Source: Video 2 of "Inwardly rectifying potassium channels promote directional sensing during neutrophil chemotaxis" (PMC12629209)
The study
The authors use zebrafish larvae and human and mouse neutrophils to ask what inwardly rectifying potassium channels, particularly Kir7.1 (gene kcnj13), do in neutrophil migration, using inhibitors, mutants, voltage imaging and optogenetics.

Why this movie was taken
It is part of the genetic tests in live larvae (3 days post fertilization). Left panel (wt): wild-type sibling control. Right panel (Jaguar): mutant carrying a germline point mutation in Kir7.1 (G157E, dominant-negative), which also alters pigment pattern. A transgene labels neutrophils with mCherry; the movie is greyscale. The chemoattractant LTB4 was added to the bath just before filming; the assay concerns neutrophils of the caudal hematopoietic tissue and the ventral fin. The caption says trajectories are drawn over tracked cells. The printed clock runs from 0 to 40 min over 21 frames, about 2 min apart if evenly spaced. The caption gives the scale bar as 200 µm.

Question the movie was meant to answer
How do neutrophils behave after LTB4 addition, in number, path and speed, and does this differ between wild-type and Jaguar larvae?

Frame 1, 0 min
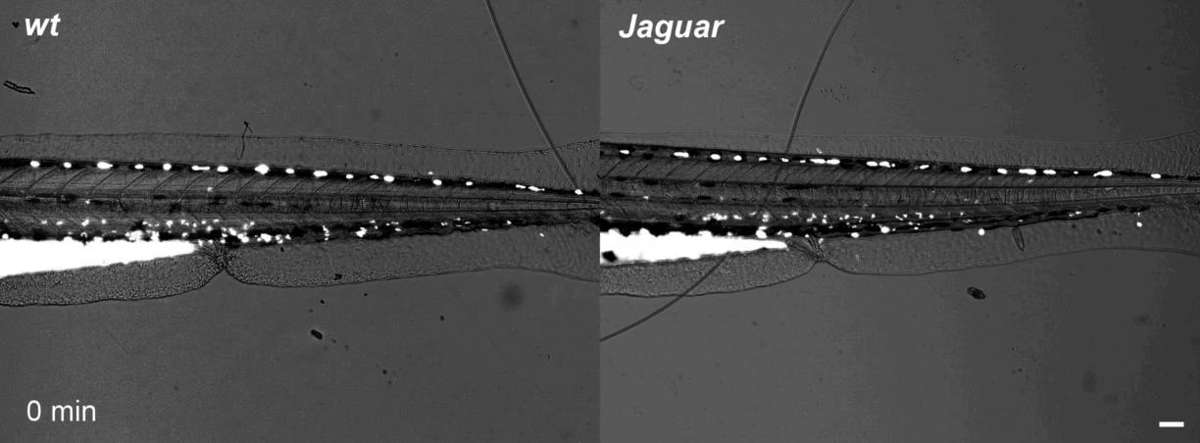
Neutrophils in both larvae still sit mainly in their reservoir, the caudal hematopoietic tissue, a blood-forming niche around the tail vein beneath the notochord. The mCherry-positive cells cluster along the ventral trunk and just behind the yolk extension, becoming sparser toward the tail tip; in Jaguar many form a row along the dorsal side of the niche. The ventral fin, a thin epidermal fold with a narrow mesenchymal space, is almost empty in both: wild type has a small cell or two at its tailward base, and Jaguar has one faint elongated object within the fold and larger round spots at its base.

From other work, LTB4 binds a Gi-coupled receptor on neutrophils (PMC8894450), and Rac2 works with PI3K to drive actin at the leading edge. Rac2 is needed for crawling but reportedly not for release from the niche (PMC5719257), so exit and motility can be separate steps. Bath LTB4 probably enters through the skin, making the fin a natural destination. Kir channels help hold a cell's resting potential negative. Kir7.1 works as a tetramer and its dominant alleles poison normal subunits (PMC7718271), as G157E is thought to do. The mutation is germline, so other tissues are affected too.

Not all signal is neutrophil: the solid yolk extension is probably autofluorescent, and the regularly spaced dorsal spots and large ventral round spots are probably pigment cells, with dark melanophores alongside. With no tracks drawn, this is the baseline.

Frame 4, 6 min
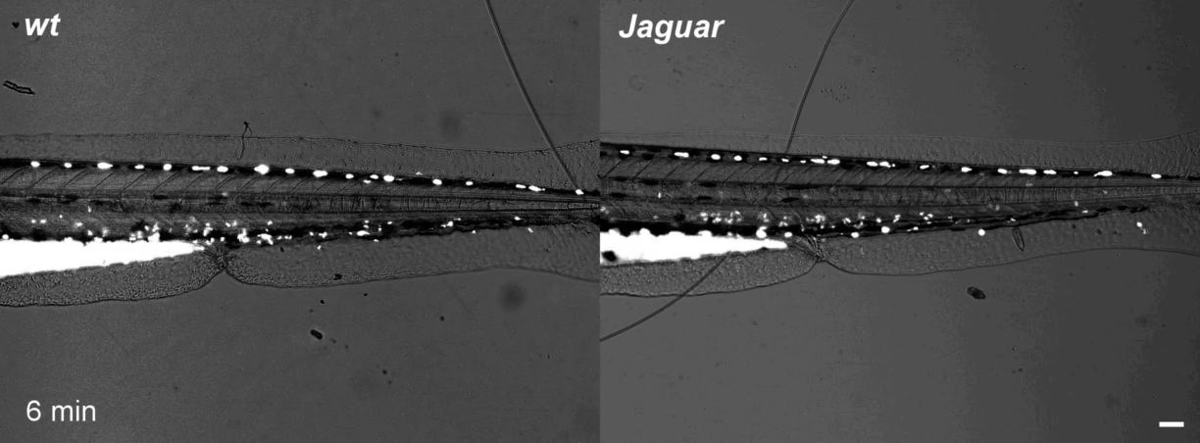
Neutrophils in both larvae are rearranging within the caudal hematopoietic tissue, and the first single cells are already crossing its edge. In wild type, clusters above the yolk extension and around its tip break up and re-form from one time point to the next, and a cell near the trunk midline elongates and creeps slightly ventrally. Behind the yolk extension one wild-type cell comes to rest just below the trunk edge at 4 to 6 min, at the base of the ventral fin. The dorsal spots stay fixed, so this is cell movement and not drift of the larva.

Jaguar neutrophils are just as active. Near the tail tip a small cell leaves the trunk, passes a large fixed spot, probably a pigment cell, and lies in the ventral fold by 6 min. The faint object in the fold behind the vent, probably another neutrophil, drifts the opposite way, toward the trunk. The mutation has therefore not abolished motility or entry into the fin.

A lag before wider recruitment is plausible: LTB4 must cross the skin, and cells must polarize and leave the niche. Without a pre-LTB4 period, these few crossings could equally be basal patrolling. No genotype difference is convincing yet.

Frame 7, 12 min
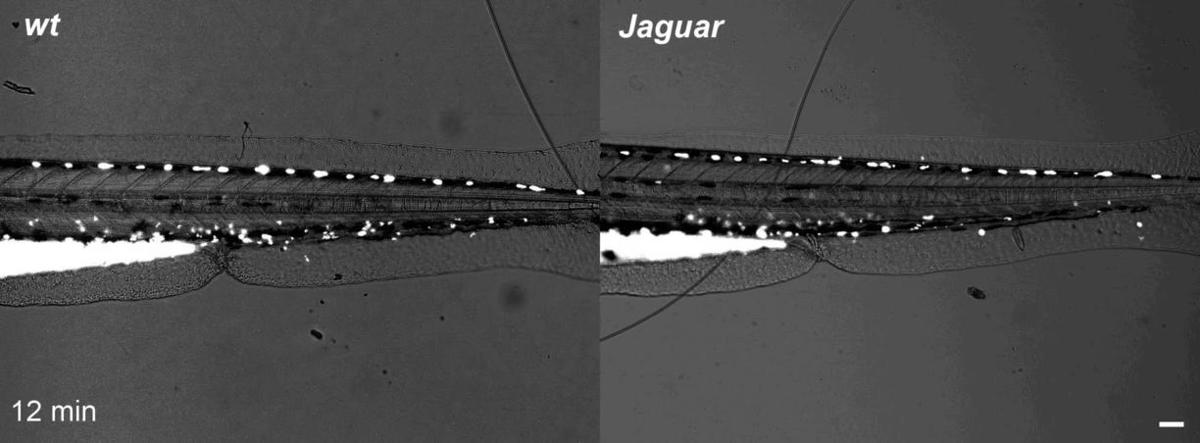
Wild-type neutrophils are moving from the caudal hematopoietic tissue into the ventral fin. The cell that had paused at the fin base is inside the fold by 8 min and deeper by 10 to 12 min, heading toward the yolk extension; at 12 min another noses out behind the extension, while a more tailward one hugs the trunk edge. The clusters above keep reshuffling. This fits LTB4 having reached the niche and polarized some cells, with PI3K and Rac probably driving protrusion at their fronts, though a few cells can't exclude ordinary wandering.

Jaguar matches this at first. Its tail cell stays in the ventral fold and reaches its deepest point around 10 to 12 min. Behind the vent the faint cell has returned to the fin base by 8 min, and a second small cell skirts the base and then merges with the trunk edge. The row of neutrophils along the dorsal side of the niche loosens, and some cells line up near its ventral edge. Others become dim and blurred; fixed trunk structures stay sharp, so these cells have probably changed depth. With one or two cells in each fin, fin entry does not yet separate the genotypes; what differs is that the Jaguar cells near the vent stop at the edge.

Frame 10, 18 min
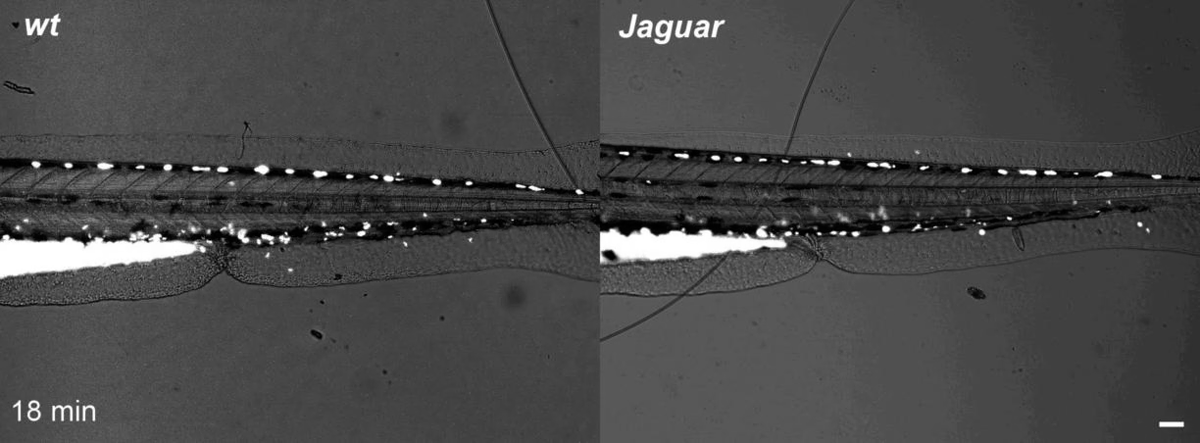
Wild-type neutrophils are now migrating through the ventral fin as individuals, not just spilling over its edge. The cell already in the fin first runs toward the yolk extension, curls, then turns toward the fin margin. A second cell leaves the fin base and follows a similar oblique course. Farther tailward another enters, while a fourth goes out to 16 min and then turns back. The leading cell changes from elongated to curved to compact as it turns, which fits repeated reorientation of an actin-rich front; the protrusion itself is not resolved.

Not every wild-type cell heads ventrally: a blurred one, probably a neutrophil at another depth, climbs dorsally across the flank. Bath LTB4 may therefore be raising general motility as well as guiding cells, although wandering remains possible.

Jaguar neutrophils also crawl in fin tissue, but few do so ventrally. The tail cell wanders in the ventral fold and has turned back toward the trunk by 18 min; one cell has moved out into the dorsal fin by 14 min and another lies at its base. Behind the vent, where wild type is filling, small cells sit along the ventral trunk edge without crossing, and many blurred ones lie above the niche. This looks more like failed ventral exit than failed crawling, although delay or larval variation could also explain it.

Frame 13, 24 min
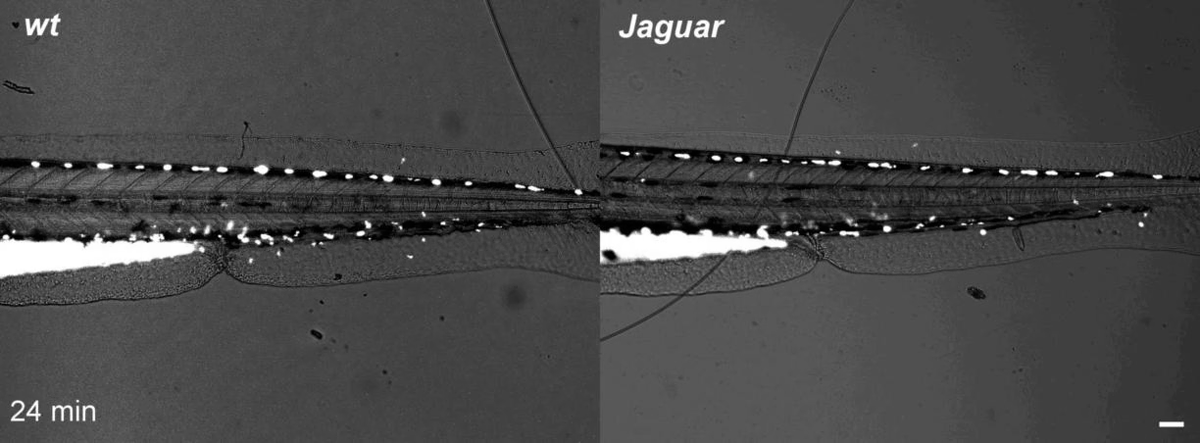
Wild-type neutrophils are still being recruited to the ventral fin, but those already there are roaming rather than heading one way. Of the two cells behind the yolk extension, one drops deeper into the fin and then runs toward the extension, while the other goes the same way before turning back toward the trunk by 24 min. Farther tailward, one cell goes deeper, another appears near the base, and the one that had turned back has rejoined the trunk edge. A neutrophil also leaves the dorsal trunk and is well into the dorsal fin by 24 min, and the blurred flank cell that had climbed is now descending. Such reversals fit bath LTB4 surrounding the cells without a lasting gradient: Gi signalling would keep Rac-driven fronts active while direction drifts. Local cues or baseline wandering remain possible.

Jaguar neutrophils keep crawling too: two now roam the dorsal fin. But the single cell in the ventral fold retraces its course, passes the fixed spot and is back at the trunk tip by 24 min, close to where it began. Behind the vent, cells line the trunk edge and none enters. Motility with poor net exit therefore fits Jaguar better than lost motility, though one larva per genotype cannot link it to neutrophil Kir7.1.

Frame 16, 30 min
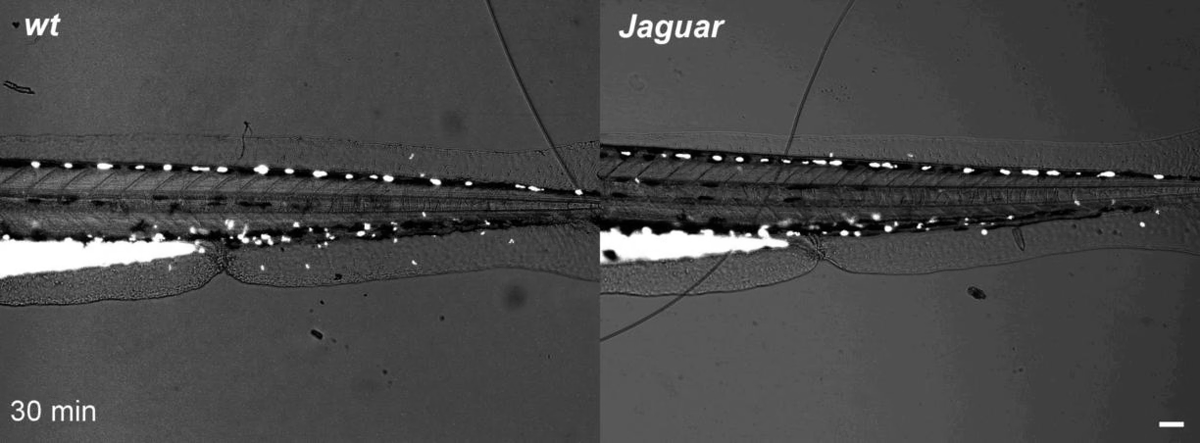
Wild-type neutrophils keep entering the ventral fin, now along more of its length. Besides the cells behind the yolk extension, one appears in the fold beneath the extension and moves deeper by 30 min, and another lies well toward the tail. Traffic is not one-way: the cell that had turned back at 24 min seems to rejoin the niche edge, while another leaves the base and heads obliquely toward the fin margin. The earlier entrant moves deeper, then slows. The blurred flank cell finishes its descent into the niche, and the dorsal-fin cell also shifts. Such scattered entry and return fits LTB4 arriving over the whole skin, with motility sustained but no single target.

Jaguar neutrophils also reverse: one of the two dorsal-fin cells returns to the dorsal trunk edge by 30 min while the other keeps roaming, and the former ventral-fold cell slips round the trunk tip into the tail fin. A further cell crawls along the dorsal trunk stripe. The ventral fin behind the vent stays empty, with cells still lined along its base, so the mutant retains movement but makes few productive ventral exits. Weaker chemoattractant response or poor persistence could explain this; altered signalling from non-neutrophil tissue remains possible.

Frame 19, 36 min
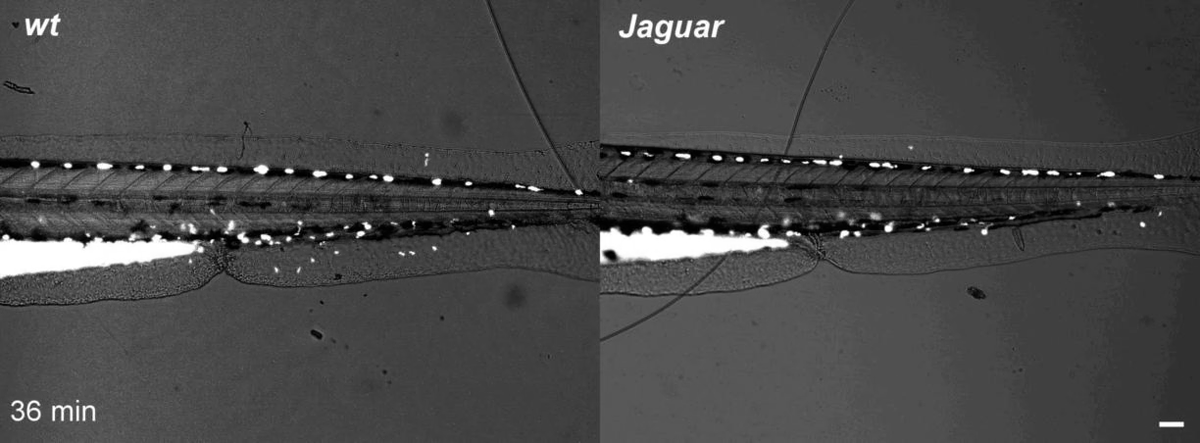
Wild-type neutrophils keep accumulating in the ventral fin. Behind the yolk extension roughly seven now lie apart in the fold, including three toward the tail where one stood at 30 min. LTB4 is itself a neutrophil relay signal in other work, but these cells stay separate, so this is dispersed recruitment and not swarming.

Paths still bend: the cell beneath the yolk extension advances tailward, then angles back toward the trunk, changing from elongated to curved to compact. It covers most of a scale-bar length in 6 min, unusually fast if that bar is truly 200 µm. Another neutrophil stretches out of the niche cluster and climbs the flank, and a second cell joins the one in the dorsal fin. Such scatter again favours enhanced motility without a lasting ventral gradient.

Jaguar neutrophils still shift around the niche, some blurred above it, but the ventral fin gains no clear entrants. By now, slow LTB4 penetration alone is a weaker explanation; poor exit or persistence remains likelier.

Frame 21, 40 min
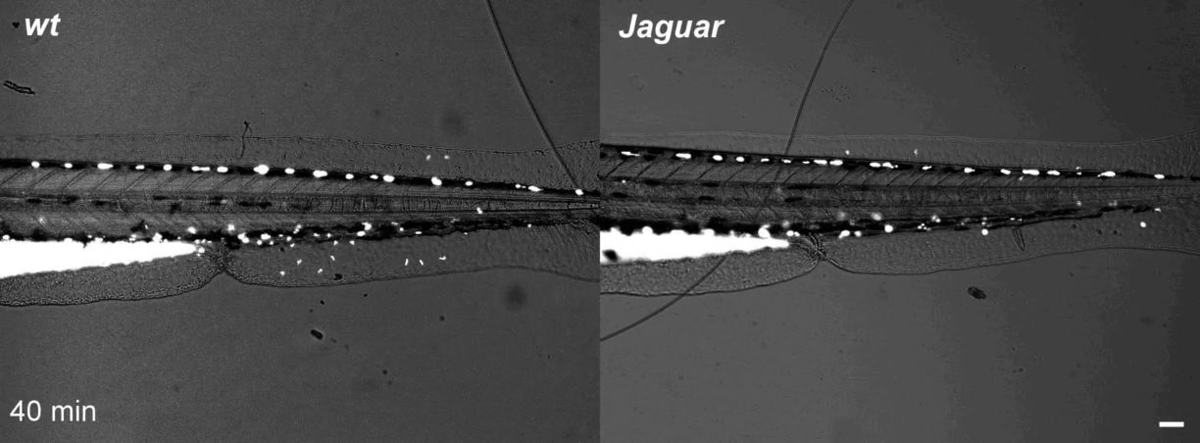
Wild-type neutrophils are still roaming the ventral fin at the end of the movie, but their number there has levelled off. Seven lie clear of the trunk edge behind the yolk extension, as at 36 min, with two or three more at the fin base that may yet enter or turn back. Most of those in the fold shift deeper or tailward, and the three nearest the tail stay spaced apart as they descend, again without swarming. The cell beneath the yolk extension climbs back to its tip and leaves the fold, so exit continues alongside entry. The two dorsal-fin cells separate as they roam.

Jaguar neutrophils remain motile: a cell that had returned to the dorsal trunk edge moves out into the dorsal fin again, and another crawls headward within the dorsal stripe until it merges in outline with a fixed pigment spot. Behind the vent a cell at the ventral trunk edge bulges toward the fin at 38 min but has not entered by 40 min. The niche cells thus seem able to reach the boundary and not cross it. Kir7.1 loss may weaken the membrane-potential support for LTB4-directed exit while sparing basic crawling, but stronger niche retention, altered fin tissue or larval variation could also contribute. Ventral recruitment differs clearly here.

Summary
Neutrophils at this stage reside largely in the caudal hematopoietic tissue, from which attractants can mobilize them. From other work, LTB4 acts through a Gi-coupled receptor (PMC8894450), PI3K and Rac2 drive actin at the leading edge (PMC5719257), and Kir channels help keep the membrane potential negative. None of these signals is visible here.

At 0 min both larvae held their neutrophils mainly in the niche, and by 6 min cells were rearranging in both. A first wild-type cell paused at the ventral fin base at 4 to 6 min and was in the fold by 8 min. Others followed, wandered and reversed from 16 to 24 min, and entered along more of the fin by 30 min. The number clear of the trunk edge behind the yolk extension rose from three or four at 18 to 30 min to seven at 34 min and stayed at seven to 40 min, with more at the base. In Jaguar one cell near the tail tip entered the ventral fold by 6 min, wandered and returned to the trunk by about 24 min; a faint cell already in the fold at 0 min also went back. Two roamed the dorsal fin, but behind the vent cells lined the trunk edge without lasting entry. The mutant thus retained crawling and lacked productive ventral exit, plausibly because lost Kir7.1 current weakens the response.

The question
The movie answers partly. Number: ventral recruitment differs clearly between these two larvae (compare 24, 34 and 40 min with 0 min). Path: wild-type cells move individually, with bends and reversals, yet several end far from where they began; the Jaguar ventral-fin cell looped back after 24 min with a net displacement of only a tenth of its path. Speed: wild-type ventral-fin cells covered about 1.1 to 2.0 scale-bar lengths per 10 min and the Jaguar one about 1.3; dorsal-fin cells in both moved at about 1.0. The few crawling cells therefore show no clear speed defect, but they are too few, and niche cells cannot be followed. If the bar were 200 µm, the wild-type ventral-fin speeds would be about 22 to 40 µm/min, above the roughly 15 µm/min average reported in wounded larvae (PMC10427629), and one panel would span over 5 mm, more than a whole larva; the bar label is probably too large. One larva per genotype, no vehicle control and a germline mutation mean the movie cannot show that LTB4 caused the movement or that neutrophil Kir7.1 explains the difference.

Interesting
1. Jaguar cells entered the dorsal fin earlier than wild type: two were there by about 20 min, whereas wild type had one at 20 min and two by 34 min. Jaguar may impair exit from the ventral niche more than crawling in fin tissue. Rac2 loss shows that crawling and release can be separate (PMC5719257), and CXCL12/CXCR4 signalling holds neutrophils in this niche (PMC6684839), so stronger retention is a rival explanation. Confidence is low, given the counts. Counting both fins in many larvae, expressing Jaguar Kir7.1 only in neutrophils, and blocking CXCR4 would test this.

2. Wild-type fin neutrophils stay dispersed and turn back, and their number levels off as some leave, which suggests increased motility without a stable gradient or swarming relay. Confidence is moderate for the pattern and low for the cause. Vehicle baths, a local LTB4 source and imaging of a PI3K or Rac reporter would separate these possibilities.

3. Sharp niche cells above the yolk extension dwindle in both larvae: gradually in wild type, from about 21 to 7, and abruptly in Jaguar, from about 17 at 10 min to 3 at 14 min. Fixed trunk structures stay sharp, so a panel-wide focus loss is unlikely. The cells may have changed depth, moved to the ventral edge, clustered or entered blood. Confidence is moderate for the loss and low for the destination. Volumetric imaging with labelled vessels and photoconverted neutrophils would show where they go.

